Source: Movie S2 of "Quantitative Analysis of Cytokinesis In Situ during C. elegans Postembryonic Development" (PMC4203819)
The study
The authors film cell division inside living, anaesthetised C. elegans larvae and measure the speed and geometry of contractile ring closure in the vulval precursor cells (VPCs), a simple epithelium, and in other cell types.

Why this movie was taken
It is from the part that looks at a second tissue, the somatic gonad, an ovoid group of cells surrounded by a basement membrane, to compare with the VPCs. One late third-stage larva, about 31 hours after hatching (12 VPC stage), with no RNAi treatment mentioned. It expresses GFP-tagged non-muscle myosin II (NMY-2), a core component of the contractile ring. Single panel, shown in inverted grey, so darker appears to mean more myosin. Anterior is left and the ventral cuticle is at the bottom; the somatic gonad lies above the row of VPCs. Each frame is a maximum projection of 0.6 µm confocal slices, 30 s apart; the clock (min:s) runs from 00:00 to 29:30. Scale bar 10 µm.

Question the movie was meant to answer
Where and when does myosin distribution change in the somatic gonad cells over this half hour, and how does any division proceed?

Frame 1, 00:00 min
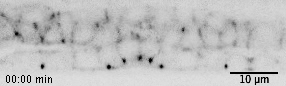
The somatic gonad is a packed, ovoid group of cells inside a basement membrane, lying on the vulval precursor cells (VPCs), a single-layered epithelium whose apical side faces the ventral cuticle. NMY-2 is the motor that tensions the cortex of these cells. In other animal cells, anaphase spindle signals activate RhoA at the equator, where myosin gathers with actin and closes as a ring, leaving a midbody. This movie asks when and where gonad cells make that switch, and whether crowded neighbours affect closure compared with the VPCs.

At the start, the gonad cells carry myosin mainly as weak, patchy cortex that outlines rounded cells, with a thin line along their ventral edge. A few compact foci stand out, the strongest in the anterior gonad. I see no clear equatorial band or furrow there yet. The foci could be late rings, midbody remnants or contractile patches, and one projection cannot separate these.

The posteriormost VPC, by contrast, is probably already in cytokinesis: a V-shaped dorsal patch faces a flat ventral band about 2 µm away, as expected for a ring seen edge-on. The other VPCs hold compact myosin foci near their apical side, probably remnants of earlier rings. The central ones sit more dorsally in a shallow arch, consistent with the vulval epithelium starting to invaginate.

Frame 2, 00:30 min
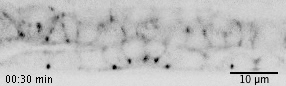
No gonad cell has begun dividing: none shows an equatorial band or inward furrow. The larva has moved about 1 µm posteriorly as a whole, carrying gonad and VPCs together, so most of the apparent displacement is not cell movement.

After allowing for that shift, the gonad cortex keeps its patchy outline. In the anterior gonad, one interior patch and one ventral focus look denser and more compact. Local myosin clustering could do this, since cortical actomyosin in other cells gathers and disperses over tens of seconds, but so could a small change of depth in the projection. One interval cannot establish recruitment.

The posteriormost VPC keeps its facing dorsal and ventral myosin patches, supporting a ring seen edge-on. The gap shortens by only about 0.2 µm, too little over one interval to prove closure. The compact VPC foci keep their spacing and shallow arch, so they are persistent structures. That fits the midbody remnants suggested earlier, but stable myosin at apical cell contacts would look the same.

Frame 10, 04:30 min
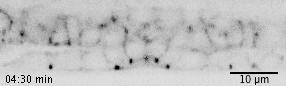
The posteriormost VPC closes its contractile ring, the main event of this interval. Its facing patches draw from about 1.9 µm apart to 0.8 µm by 01:30 and merge by 02:00, leaving a weak, diffuse focus near the apical side. The dorsal patch travels roughly 1.4 µm while the ventral one shifts about 0.5 µm at most, so the furrow comes in mainly from the basal side. In other epithelia, apical junctions are thought to anchor the ring and make it close from basal to apical (PMC10709429); nothing here marks junctions.

The anterior gonad cells only redistribute cortical myosin, and none has assembled a ring. The interior patch stays dense until about 03:00, then spreads into a faint smear by 04:30, which argues against a stable midbody and suggests a transient actomyosin cluster, although movement out of the imaged depth is possible. Just posterior to it, the ventral focus strengthens until about 03:00; by 04:00 myosin lines the ventral edge of the neighbouring wedge-shaped cell, joining two corner foci. That line is probably tension-bearing basal cortex, since nothing is moving inward.

The other VPC foci keep their arch, though the one anterior to the closing ring weakens. The two central VPCs show clearer rounded outlines, which could be early mitotic rounding.

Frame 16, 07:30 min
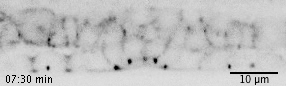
Two neighbouring anterior VPCs have entered cytokinesis, following the posteriormost VPC. Myosin collects at the ventral edge of the more posterior cell by about 05:30, and by 06:00 each cell carries a facing dorsal and ventral patch, as expected for rings seen edge-on. In the posterior cell the patches go from about 3.5 to 2.9 µm apart by 07:30: the dorsal patch moves ventrally while the ventral one hardly moves, so closure runs toward the apical side, as in the posteriormost cell. The stable apical focus between the two cells supports a midbody remnant linking sisters. They are probably the anterior pair of P5.p granddaughters, since only a subset of P5.p and P7.p granddaughters divide along the body axis (PMC1857733).

The gonad still lacks an identifiable ring. A large rounded anterior cell gains a clearer outline and denser myosin along its ventral margin; this could be mitotic rounding, or the cell entering the imaged depth. The strong focus beside it peaks around 05:00–05:30, then thins to a streak, while the neighbour's basal line fragments, favouring transient cortical tension over a furrow.

The posteriormost VPC's closed ring has left a single subapical focus. The central VPCs remain undivided.

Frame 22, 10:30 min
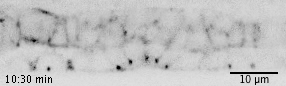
The large anterior gonad cell is switching myosin from a rounded cortex to what is probably its equator, the gonad's first convincing sign of division. Myosin outlines most of its margin by 08:30–09:00, with a strong anteroventral corner focus; it then concentrates on the dorsal arc from 09:30 and the mid-ventral margin from 10:00. By 10:30 the two dense patches face each other obliquely while the corner focus disperses. RhoA-driven recruitment after anaphase onset would produce this pattern, and supports the mitotic rounding suggested earlier. Ingression is not yet clear, so transient cortical contractility remains possible.

The two anterior VPC rings keep closing: in the posterior cell, the patches go from roughly 2.7 µm to just over 1 µm apart. The ventral edges now also move inward, so closure is less one-sided than I described. The persistent focus between these cells stays put.

The central VPCs show no ring and their rounded outlines fade, weakening the case for mitotic rounding. The middle apical focus of the arch strengthens, perhaps through recruitment at a cell contact.

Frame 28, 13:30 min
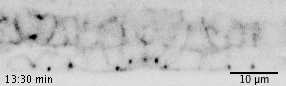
The large anterior gonad cell is now dividing: myosin has compacted into two facing equatorial clusters that move inward, confirming a contractile ring seen edge-on. The gap between clusters narrows slowly at first, from about 6.4 to 5.5 µm by 12:30, then to about 4.5 µm by 13:30. Slow early narrowing while the broad patches condense suggests the ring organises before it constricts quickly. Both clusters advance, so closure is fairly symmetric so far. Myosin also sharpens along the cell's anterior and posterior margins at 13:00–13:30; this is probably polar or neighbouring cortex under tension as the cell changes shape, though the projection cannot assign it to one membrane.

Both anterior VPC rings have essentially closed. Each facing pair merges into one focus near the apical side, probably a nascent midbody; in the anterior cell a faint line runs dorsally from it, consistent with a new sister border. Whether abscission has occurred is not visible.

In the arch, the middle focus weakens again while its posterior neighbour strengthens, so myosin there fluctuates without a new ring.

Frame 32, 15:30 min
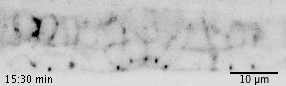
The anterior gonad cell has passed from slow ring organisation into fast constriction. The gap between the inner edges of its facing myosin clusters falls from about 3 µm to 1.5 µm by 14:30, and closes by 15:30. The dorsal edge now outruns the ventral one, advancing about 1.2 µm against 0.4 µm in the first minute, so closure has become unequal. The result is one dense dorsoventral band, still about 4 µm long, so myosin has not collapsed to a midbody-like point. Myosin probably lines the ingressing furrow between daughters, although the near and far arcs of an incompletely closed, tilted ring would also project as a band; full closure is unproven. The ventral cluster also moves posteriorly, making the oblique plane more upright.

Myosin on the cell's anterior margin condenses until 14:30, then splits and fades, suggesting transient cortical contraction there or in its neighbour.

A posterior VPC, undivided until now, is probably starting cytokinesis. Ventral myosin gathers at 14:30, and facing dorsal and ventral patches about 2.9 µm apart appear by 15:00 and strengthen by 15:30, resembling the early anterior VPC rings, without clear ingression yet.

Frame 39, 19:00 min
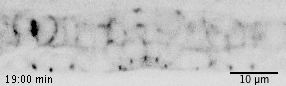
The anterior gonad division has slowed into compaction. The dense myosin band, bowed posteriorly at 15:30, fills in and straightens by 18:30–19:00, but shortens only from about 4 to 3.5 µm. A tilted ring condensing would look this way, as would myosin lingering along a curved furrow. The posterior daughter becomes more fully outlined as cortical myosin joins up around it, and a faint tail links the band to its ventral edge from 17:00, probably furrow or new sister cortex.

A second gonad cell, anterior to the gonad's middle, is probably starting cytokinesis. Dorsal and ventral myosin patches face each other from 16:00 and come closer, from about 4.7 to 3.5 µm by 19:00, both moving inward. In the mid-gonad, another facing pair appears by 18:30 and narrows from about 3.6 to 3.2 µm, an early sign of a third ring; a separate, more posterodorsal focus also appears.

The posterior VPC closes its ring: the patches merge by 16:30, and the dorsal myosin has moved about 1.5 µm ventrally by 18:30, ending as one fuzzy subapical focus. Like the other VPC rings, it closes toward the apical side. The anteriormost VPC remnant condenses to a point, supporting a midbody.

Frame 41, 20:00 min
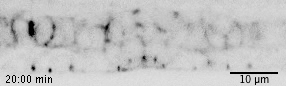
The second gonad cell, anterior to the gonad's middle, continues what looks like ring closure. Its dorsal and ventral myosin patches draw from about 3.5 to 2.8 µm apart, centre to centre, and by 20:00 a streak of myosin joins them. Furrow ingression with a tilted ring arc in projection would produce this. However, the dorsal patch also branches anteriorly and dorsally, so a contracting contact between several cells remains possible.

The mid-gonad now holds two facing pairs of myosin patches, probably two more early rings. The anterior pair narrows from about 3.2 to 2.8 µm. In the posterior pair, a posterodorsal focus faces a streak that becomes clear at 19:30; they lie about 4.9 and then 4.5 µm apart.

In the anterior dividing cell, the dense band stays about 3.5–4 µm long, so compaction has nearly stalled and no midbody-like point has formed. Around it, the daughters' outer margins remodel in opposite ways: the anterior focus spreads into a line by 19:30, while the posterior arc is continuous at 19:30 and breaks into three clusters by 20:00. This probably reflects local actomyosin clustering, in the daughters or their neighbours, rather than new furrows. The anterior VPC remnants persist.

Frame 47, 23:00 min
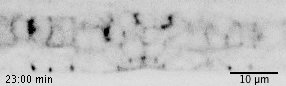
Two mid-gonad cells are probably closing contractile rings. In each, facing myosin patches strengthen and join: the anterior pair into a short band by 22:00, the posterior pair into a curved arc between 21:30 and 22:00. The ends then draw in, from about 2.8 to 1.8 µm and from about 4.3 to 2.5 µm since 20:00. Tilted rings with only one arc in view would look this way; contraction along a rounded cell's border could too, but explains the paired approach less well.

In the second dividing cell, the patches merge into one dense band about 3 µm long, supporting furrow closure, while the dorsal branch thins. The anterior cell's band still persists at about 3.5 µm, whereas its daughters' outer cortex weakens, as expected if cortical tension relaxes after division.

The two old VPC foci that lie just outside the arch at its anterior base and near the posterior VPCs sink to a low at 22:30; the posterior one is dense again at 23:00. Apical myosin beneath the arch looks slightly more continuous around 22:00–22:30, then returns to its earlier level. Myosin spreading along the apical surface could do this, but a small depth change would fit the rapid return better.

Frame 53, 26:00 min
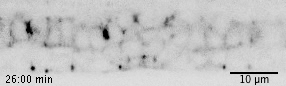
The two anterior gonad divisions keep compacting their furrow myosin, without collapsing to a midbody-like point. In the anteriormost dividing cell, the band nearly separates into dorsal and ventral clusters at 24:00–24:30, rejoins by 25:00, then narrows and shortens to about 3 µm. Local redistribution or a tilted ring's arcs overlapping differently in projection could explain this; it does not show the ring reopening. The second cell's myosin compacts steadily, from about 3.2 to 2.5 µm long, as its dorsal branch thins, supporting late closure.

The two mid-gonad rings draw in further until about 24:30, then lose myosin, the posterior one fragmenting by 26:00. Myosin disassembly or movement out of the imaged depth would fit. The posterior VPC ring also faded after it closed, so fading alone does not argue against cytokinesis.

The old VPC focus at the anterior base of the arch regains its density at 24:00, at the site it held before dimming. It was therefore probably out of the best imaged depth, or briefly poor in myosin, rather than newly assembled. The focus posterior to the arch moves about 1.2 µm toward it, probably as the apical surface remodels during invagination.

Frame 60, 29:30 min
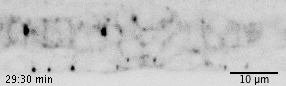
The two anterior gonad divisions end the movie in late furrow compaction. In the anteriormost cell, the myosin band lengthens to about 3.4 µm at 28:00, sheds a small ventral cluster by 28:30, then shortens to a smooth 2.5 µm body. The second cell's band compacts from about 2.7 to 2 µm. Myosin is probably gathering around narrowing bridges between daughters, but neither structure is yet midbody-sized and abscission is not visible.

The mid-gonad rings now diverge: the anterior one condenses into a persistent compact focus, as expected late in cytokinesis, while the posterior one disperses without a visible remnant. A posterodorsal gonad focus appears abruptly at 27:30, holds until 28:30 and fades by 29:30, which could be a transient contractile cluster or a compact structure crossing the imaged depth.

The anterior VPC remnants persist, supporting midbodies. Several other VPC foci, including those at the arch and on both sides of it, dim together at 28:00, so a small depth change is likelier than separate disassembly at each. The faded focus of the posterior VPC ring reappears near its old site at 29:00–29:30, suggesting that its remnant had left the imaged depth, although myosin could also have returned.

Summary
The somatic gonad cells use cortical NMY-2 to hold tension, then concentrate it at the equator to divide. Until about 08:30, the gonad showed only patchy, fluctuating cortex and transient foci. A large anterior cell then gained a continuous outline. Its myosin gathered into facing patches by 10:30, which moved inward and met by 15:30; the resulting band shortened slowly to about 2.5 µm by 29:30. A second cell, anterior to the gonad's middle, probably divided next: patches faced each other from 16:00, joined at 20:00 and compacted to about 2 µm. Two mid-gonad cells probably followed, with facing patches from 18:30 and 19:30 that merged by 22:00; one left a compact focus and the other dispersed.

Below, four VPCs closed rings. The posteriormost was already closing at 00:00 and merged by 02:00; two anterior VPCs closed between about 06:00 and 13:30; a more central posterior VPC began at 14:30, and its patches merged by 16:30.

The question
The movie answers well for one gonad division and probably for three more. The anterior cell shows rounding (07:30–09:00), equatorial recruitment (10:30), ingression (12:30–15:30) and slow compaction (15:30–29:30). The other rings start later and successively more posteriorly. From facing patches to joined myosin takes about 3–5 min in each gonad cell. Both edges advance: in the anterior cell the dorsal edge travels roughly twice as far as the ventral, whereas in the second cell the two move about equally. In the best-resolved VPC, dorsal myosin travels nearly three times as far, so closure is more strongly one-sided, toward the apical surface. Maximum projection hides ring tilt, and without membrane or chromosome markers, full closure, abscission and cell identities remain unproven.

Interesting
1. Furrow myosin in the two anterior gonad divisions stays elongated for about 9–14 minutes after its patches join, whereas VPC myosin reaches compact foci within a few minutes. Crowded neighbours or a wide intercellular bridge could delay compaction. Confidence: moderate, because tilt matters and one mid-gonad ring does become compact. Test: 3D imaging with membrane and midbody markers, and ablation of neighbours.

2. VPC divisions are mirror-symmetric in place but not in time. The anterior pair and the posterior pair each flank an old apical focus, and fit P5.p and P7.p granddaughters, of which a subset divides along the body axis (PMC1857733). The anterior sisters start within about half a minute of each other; the posterior sisters start at least 14 minutes apart. Confidence: high for the pattern, moderate for the lineage, low for the cause of the timing difference. Test: histone and membrane markers with lineage tracing in many larvae.

3. Old apical VPC foci weaken in the second half of the movie, while one anterior remnant stays dense, so bleaching alone is unlikely. Two foci dip at 22:30 and return within two minutes, and several dim together at 28:00, so shifts in imaged depth explain part of this. Gradual loss within the arch could still be midbody disassembly or apical remodelling during invagination. Confidence: low. Test: co-image midbody and junction markers in deeper stacks, with FRAP of NMY-2.

